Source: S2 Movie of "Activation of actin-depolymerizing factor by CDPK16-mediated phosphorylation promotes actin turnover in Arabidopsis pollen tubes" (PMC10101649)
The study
The authors ask whether and how CDPK16, a calcium-dependent protein kinase, affects the actin cytoskeleton in Arabidopsis thaliana pollen. They use mutants, live imaging of pollen tubes and tests with purified proteins.

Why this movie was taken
It shows one growing pollen tube of cdpk16-1, a T-DNA insertion knockout of CDPK16; a separate movie shows a wild-type tube for comparison. The tube expresses Lifeact-eGFP from the Lat52 promoter, which labels actin filaments (single channel, shown in grey; brighter means more label). Single panel. Z-series (0.7 µm steps) were taken on a spinning disk confocal microscope with a 60× oil objective; how each z-series was turned into a frame is not stated, but a projection is likely. One frame every 3 s, 200 frames, with a printed clock running from 0 to 597 s; played at 5 frames per second. Scale bar (white vertical line) 10 µm. No drug treatment is mentioned for this movie.

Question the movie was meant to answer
How are actin filaments arranged in a growing pollen tube lacking CDPK16, particularly near the tip, and how do they change over time?

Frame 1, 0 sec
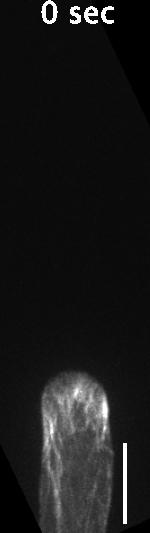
A pollen tube is a single cell that elongates only at its dome, where secretory vesicles fuse to supply new membrane and wall while turgor pushes the tip forward. From other work, myosins haul organelles and vesicles along actin cables in the shank. Nearer the tip, membrane-anchored formins nucleate finer filaments that help gather vesicles, while severing and depolymerizing factors such as ADFs keep those filaments short-lived. Cytosolic calcium is highest at the tip, so a calcium-dependent kinase like CDPK16 could link that gradient to actin turnover. This tube lacks CDPK16, and Lifeact-eGFP reports where its filaments lie and how they rearrange.

At the start, the tube has a polarized actin array. Lifeact signal is concentrated in the last 7–8 µm, where filaments run from the dome and its flanks back into the cytoplasm, with especially strong signal along one flank and a bright patch just behind the apex. Behind this zone the tube keeps mostly lengthwise cables, the most prominent near one side, and its interior is dimmer. The extreme apex is fainter but still labelled. The dense tip array might reflect slowed filament turnover, but one frame cannot show turnover, and judging excess actin needs the wild-type tube.

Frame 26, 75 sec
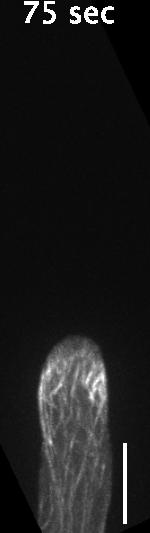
The tube is growing at a fairly steady pace, its dome advancing about 4.3 µm in 75 s (roughly 3.4 µm/min), so loss of CDPK16 has not stopped tip growth. The dense actin zone moves forward with the dome. For it to keep pace, filaments must form or be brought in near the new tip while the array is dismantled or thinned into cables at its rear; formin-driven assembly at the membrane is a likely source.

Individual structures are short-lived. A thick bundle slants inward from one shoulder by 51 s, is shorter at 63 s, and by 75 s several short oblique bundles occupy that flank. Turnover therefore continues in the mutant, although bundling, sliding or breakage could contribute, and a slower rate is not excluded. Cortical bundles along both flanks last longer, but the bright cable that runs from the other shoulder deep into the shank at 30 s has given way by 57 s to a flank bundle that ends bluntly behind the array, so shank tracks are remodelled too.

The dome has become more tapered, with a deeper, diffusely labelled cap ahead of the bundles, while more lengthwise cables fill the shank.

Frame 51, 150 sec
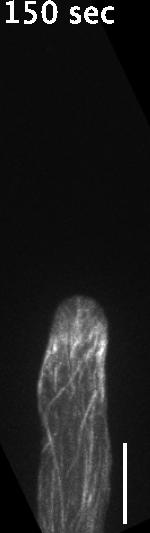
The tube keeps growing at about 4 µm/min, but it now builds a narrower cylinder: about 4 µm behind the apex it is roughly 7.5 µm wide, against 8.5 µm at 75 s. The shoulder on one flank stays put while the tip moves on and veers by up to 10° toward the other flank, as expected if expansion is confined to the dome and the older wall has stiffened. The narrowing probably reflects a smaller zone of secretion or softer wall.

The dense actin zone advances with the dome, and its rear is dismantled unevenly. Bundles along that shoulder remain bright to about 126 s, then largely fade by 150 s, while the opposite flank stays strongly labelled. Behind the array, two oblique cables, one from each flank, converge in the shank by 90 s; their meeting point slides forward after 108 s, and between 114 and 117 s the longer one is replaced by short, separated pieces. Severing would fit, though unbundling could also open the gaps. Another long oblique cable spans the tube by 138 s and persists at 150 s.

Streaks reach into the apical cap at 99–105 s, near 132 s and again at 150 s, between more diffuse states. Filaments probably form there and turn over repeatedly, although bundling or sliding could contribute.

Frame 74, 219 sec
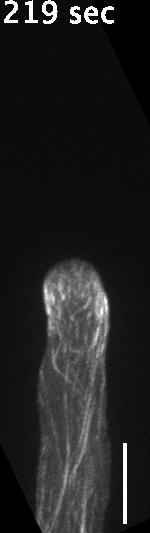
The tube keeps growing at about 4 µm/min, but its dome is now blunter, flares slightly beyond the narrow neck and leans toward the flank where actin had faded by 150 s. The growth zone has probably widened and shifted sideways, so the earlier narrowing was partly temporary.

Actin is rebuilt on that flank as the dome advances. A tangled patch appears beneath the shoulder at 186 s, and bright cortical bundles line it from 195 s. By 219 s both flanks are about equally labelled around a dimmer core that still holds short, curved bundles. Fresh assembly at the new membrane is likely, though gathering of existing filaments could contribute.

The long oblique cable lasts from 138 s to about 192 s and then comes apart. At 195 s a gap separates its bluntly ended forward part from a shorter rear piece; the rear piece is lost by 204 s, while the forward part shortens and pivots until only a nearly lengthwise remnant is left at 210 s. Severing would fit, though unbundling could also open the gap. In the shank, long cables converge into a thick diagonal bundle from about 180 s, so bundling and disassembly proceed side by side without CDPK16.

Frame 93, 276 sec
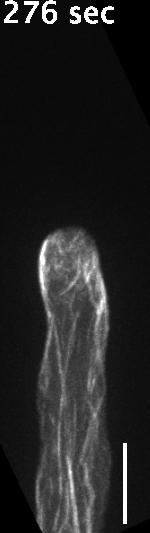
The tube keeps growing at about 4 µm/min and leans until about 255 s, then runs nearly straight by 270–276 s, while its actin becomes more asymmetric. On the flank it had leaned toward, separate bright patches give way to a nearly continuous cortical bundle that follows the dome and reaches its shoulder by 267 s. The two flanks were about equal at 219 s, but this one is nearly twice as bright by 276 s. On the opposite flank, the brightest cluster stays almost where it was as the tip moves on, and looser oblique bundles lie ahead of it. Assembly at new membrane probably favours the first flank, though bundling or sliding could contribute. Because the lean began when this flank was still the dimmer one and the bundle built up as the turn ended, the bundle more likely follows the change in growth than starts it.

In the apical cap, lengthwise streaks at 228 s are lost by 237 s, and another is present at 258 s, supporting repeated turnover. At 276 s a curved bundle about 3 µm long slants inward behind the cap.

In the shank, the thick diagonal bundle kinks by 228 s and loses its forward link by about 240 s; its rear part then swings until it runs lengthwise at 252–258 s, beside a central cable that brightens from 240 s. By 276 s cables from the brighter flank converge into lengthwise ones, probably linking subapical actin to the transport tracks.

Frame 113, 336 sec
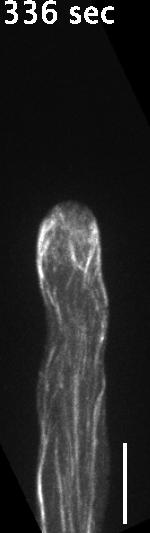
The tube grows a little more slowly, at about 3.2 µm/min, and nearly straight, while its actin stays lopsided at first and then becomes more even. The cortical bundle on the formerly leading flank persists throughout and is about twice as bright as the opposite flank near 300 s. The opposite flank gains cortical signal nearer the dome by 327 s, and by 336 s both shoulders are lined. Straight growth alongside such unequal flanks argues that a brighter shoulder does not by itself turn the tube.

The bright cluster left behind on that opposite flank thins to cortical strands by about 306 s, so old subapical actin is dismantled or dispersed without CDPK16. The curved bundle of 276 s is gone by 285 s. Near this flank, short bundles meet in a V that points rearward: the arm nearer the wall is present from about 306 s to 336 s and advances with the dome, while the inner arm is seen at 306, 312 and 324 s and again from 333 s, with blurred or missing states between. Part of the V therefore probably persists while its inner arm is rebuilt, though sliding or regrouping could contribute. The apical cap is diffuse to about 315 s, then carries short streaks close to the apex from 318 to 333 s, as expected if filaments start at the apical membrane.

In the shank, the converging cables give way to more parallel ones, and the thick central cable thins.

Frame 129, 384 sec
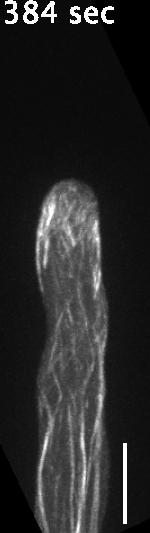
The tube keeps growing nearly straight at about 3.4 µm/min while its subapical actin is rearranged within seconds. The converging pair of bundles from 336 s has lost its V shape by 345 s. Short bundles fan rearward at 351 s, an arched strand with a bright kink crosses the tube at 369 s, and a new inward-slanting cluster is present at 384 s. Without CDPK16, bundles therefore still change over roughly 10 s; filament turnover, sliding and regrouping could all contribute.

Flank bundles last longer. The bright patch that one shoulder carries at 345 s lags behind the advancing dome and joins bundles trailing rearward, while the opposite flank stays strongly labelled closer to the tip, so the even lining of 336 s was temporary.

In the shank, mostly parallel cables near the neck give way to oblique ones that cross in a loose lattice by 384 s. Myosin-driven sliding and rebundling probably rearrange them, though in a likely projection, crossing cables need not touch. Farther back, thick lengthwise cables persist.

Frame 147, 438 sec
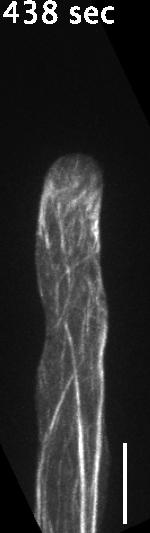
The tube keeps growing at about 3.2 µm/min and begins to lean by 8–10°, away from the flank that carried the bright bundle at 276 s. Its apical cap shows distinct filaments again. A bright lengthwise streak appears there at 393 s. By 402 s a transverse band with short prongs toward the apex occupies this region, and by 411 s the cap is diffuse again. Short oblique bundles form a zigzag at 429 s, then inward-slanting bundles with a different layout at 438 s. Assembly near the apical membrane followed by rapid disassembly is likely, though regrouping could contribute.

Farther back, a short transverse bundle emerges at the rear of the inward-slanting cluster by 390 s, lasts to 405 s and is gone by 408 s. By contrast, a lengthwise bundle seen from about 399 s persists and reaches the neck, probably linking tip actin to the transport tracks. One flank's bright patch thins by 438 s, while the other stays strong.

In the shank, the lattice becomes crossing cables, then fewer, thicker ones. An oblique cable now meets a central cable, suggesting bundling without CDPK16, although a likely projection can make separate cables appear joined.

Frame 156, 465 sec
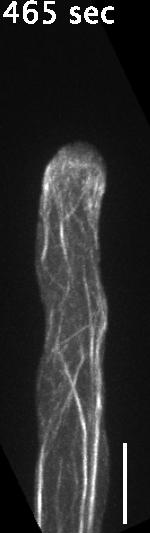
The tube keeps growing at about 3.3 µm/min and renews its flank actin near the dome while remodelling older bundles behind. The strong flank patch of 438 s thins as it is left behind, and fresh signal brightens at that shoulder by 462 s; the opposite shoulder stays lined. Assembly at new membrane plus disassembly at the rear fits this, though sliding could contribute. The lengthwise subapical bundle survives to 465 s, outlasting the short oblique bundles, which change layout between 450 and 456 s. By 465 s a transverse actin band lies behind a fainter, diffuse cap.

In the shank, the oblique cable loosens into two strands by about 450 s and dims. The central cable bends from about 462 s, and by 465 s the two form an X rather than a join, weakening my earlier suggestion of bundling at 438 s. A thin strand newly spans the tube between 462 and 465 s; such speed suggests myosin-driven swinging or sliding, although rapid elongation is possible.

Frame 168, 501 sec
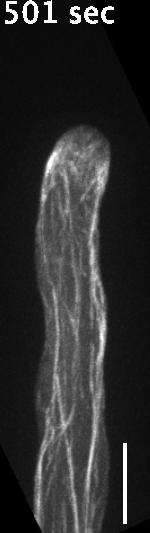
The tube grows at about 3.3 µm/min and leans more strongly, by about 15° from its long axis, while its actin cables are parted and regrouped. In the shank, the oblique arm of the X bends sharply by 483 s. By 489 s, its flank portion ends abruptly at a bright stub, separated from the oblique segment ahead. Severing at the strained bend would fit, although unbundling could also open a gap. The detached segment's forward end then retreats roughly 6 µm in 12 s, probably by sliding, shortening or both. By 501 s, the flank cable has splayed into strands that again overlap this segment, so cables regroup quickly without CDPK16.

The thin spanning strand is gone by 471 s. The long-lived subapical bundle shortens and loses definition from 477 s and is gone by 489 s, replaced by finer lengthwise cables that reach the neck by 501 s.

Both shoulders keep their cortical actin as the dome advances, about 1.5 times brighter on the outer side of the lean. This is the same flank that was brighter at 276 s, when it lay on the inner side of the earlier bend; the direction of growth has reversed without the actin asymmetry reversing, which argues against a fixed link between flank actin and turning. Cap streaks at 477–483 s give way to diffuse signal.

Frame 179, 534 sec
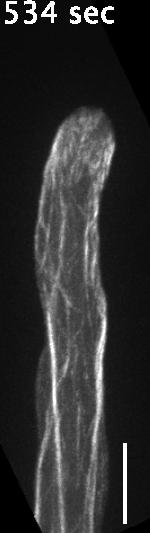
The tube speeds up to a little over 4 µm/min and keeps leaning, while its actin regroups at both ends of the array. In the shank, the X's detached oblique arm shifts rearward and is gone by 522 s. The fine central cables thin out, and by 534 s two thick lengthwise cables flank a dimmer core. One of them looks like two closely spaced strands at 528 s and a single thick one at 534 s, so zippering of strands probably contributes, with disassembly clearing the core.

At the neck, the other cable kinks sharply by 516 s; by 528 s its forward part ends near the bend, offset from the rear part. Severing at the strained kink is possible, though slippage or unbundling would look similar.

The outer shoulder's bright patch fades as the dome advances, while the inner shoulder brightens, again arguing against a fixed link to turning. Fine streaks replace diffuse signal in much of the apical cap by 528–534 s, probably from renewed assembly.

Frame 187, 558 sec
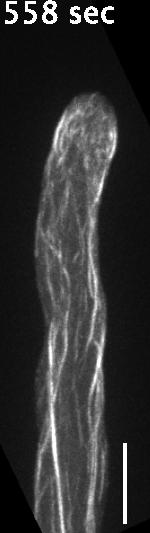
The tube keeps growing at a little over 4 µm/min while one strand of a thick shank cable buckles and comes away, the best candidate yet for severing without CDPK16. The cable opens into a small two-stranded loop at 537 s, closes by 543 s, then splits again from 546 s, its inner strand bowing inward while the outer one stays straight along the flank. At 555 s the inner strand is folded into a sharp Z with a short transverse arm; 3 s later the corner is open, leaving a hooked stub beside a forward segment that trails past it with a free rear end. The dimmer outer strand still runs past the gap, so the cable as a whole is not broken. Opposed myosin-driven sliding would compress and fold the inner strand, and the strained corner may then be cut, although unbundling could also open the gap.

The thick part of the opposite cable keeps ending just behind the neck, with only faint strands ahead of it, while an oblique strand beside it, traceable from about 546 s, brightens and extends forward, so a second track is built or zippered together there.

Both shoulders stay lined, and fine filaments persist in the cap, with a streak near the apex at 549 s.

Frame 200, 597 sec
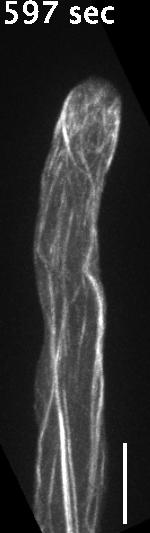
The tube slows to about 3 µm/min, still leaning, and joins its tip array to a shank track. A cable branch reaches forward from the neck by 564 s. By 576–582 s it is approaching a bundle at the outer shoulder, and by 585 s the two form one oblique strand crossing the tube for about 8 µm, still present at 597 s. Zippering of existing bundles, perhaps with filament elongation, probably made this path, although a projection could exaggerate the join.

In the shank, the outer strand of the cable that folded at 555–558 s is continuous by 564 s and becomes one thick bundle by 582–585 s, probably by gathering its neighbours. The detached inner strand does not visibly rejoin at its rear: a short segment with a free rear end remains beside the cable to 597 s. A lasting free end fits severing better than a brief parting, although complete unbundling would look the same. The thick cable bends sharply at the neck by 591 s, suggesting renewed compression. The opposite thick cable sheds a strand that is separate at its forward end by 585 s and along more of its length by 591 s, consistent with unzipping.

The cap keeps fine filaments to the end, so turnover persists without CDPK16; whether it is slower needs the wild-type comparison.

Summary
This pollen tube grows at its dome, where secretion probably supplies membrane and wall, while actin organises the cytoplasm behind. Without CDPK16, it advanced about 36 µm in 597 s (roughly 3.6 µm/min), varying between about 3 and a little over 4 µm/min. A dense array of short bundles moved with the tip, so actin was continually added or brought in at its front and dismantled or regrouped at its rear. The tube narrowed by 150 s and partly widened again by 219 s. Its growth axis tilted one way at about 60–120 s, the other way at about 165–255 s, ran nearly straight at 270–380 s, then tilted back from about 390 s to the end. Cortical bundles marked one or both shoulders throughout, while many short oblique bundles behind the cap changed over roughly 10 s. Shank cables lasted longer but crossed, bent, separated and regrouped, especially at 465–576 s; myosin-driven sliding probably contributed. By 585–597 s a tip bundle and a shank branch formed one long oblique strand.

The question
The movie answers this partly. Without CDPK16, bright cortical bundles line the shoulders and shorter, variably oriented bundles fill the subapex, behind a fainter cap that is sometimes diffuse and sometimes streaked (0, 219, 324, 384, 597 s). Mostly lengthwise cables occupy the shank (501, 597 s). The array travels with the tip and keeps rearranging (318–336, 336–384, 393–411 s), so turnover is not abolished. The companion wild-type tube also has lined shoulders, short subapical bundles and crossing shank cables; it grew somewhat faster (about 4.3 µm/min), and its overall tip pattern changed about as quickly from frame to frame. One tube of each kind cannot show whether filaments are too abundant, disorganised or slow to turn over, or whether growth is altered: that needs more cells and measured filament lifetimes and severing rates. Lifeact does not report severing or calcium directly.

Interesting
1. The growth axis swings, leaving a sinuous wall (219, 384, 597 s), as it does in the companion wild-type tube. One shoulder stayed the brighter from about 240 s to the end, through straight growth and then a lean away from it, so shoulder actin may follow secretion or wall changes rather than steer. Confidence: high for swinging, low for cause. Test: image actin with an exocytosis marker in several tubes of both genotypes.

2. Shank cables buckle and come apart within seconds. The inner strand of one folds and opens at 546–558 s while its outer strand stays continuous, and a short segment with a free rear end remains to 597 s. Compression by sliding may help cut or regroup strands. Confidence: high for buckling, low to moderate for severing. Test: faster single-plane imaging, with myosin inhibition or severing-factor mutants.

3. Shank cables become brighter and thicker between 0 and 597 s: even at a fixed 11–18 µm behind the apex, the brightest gain about 40%. One joins tip actin by 585 s. This could reflect gradual bundling and improve transport, or Lifeact stabilisation or a focus change. Confidence: moderate for the change, low for its meaning. Test: another actin reporter, lower light dose, and organelle tracking along joined cables.

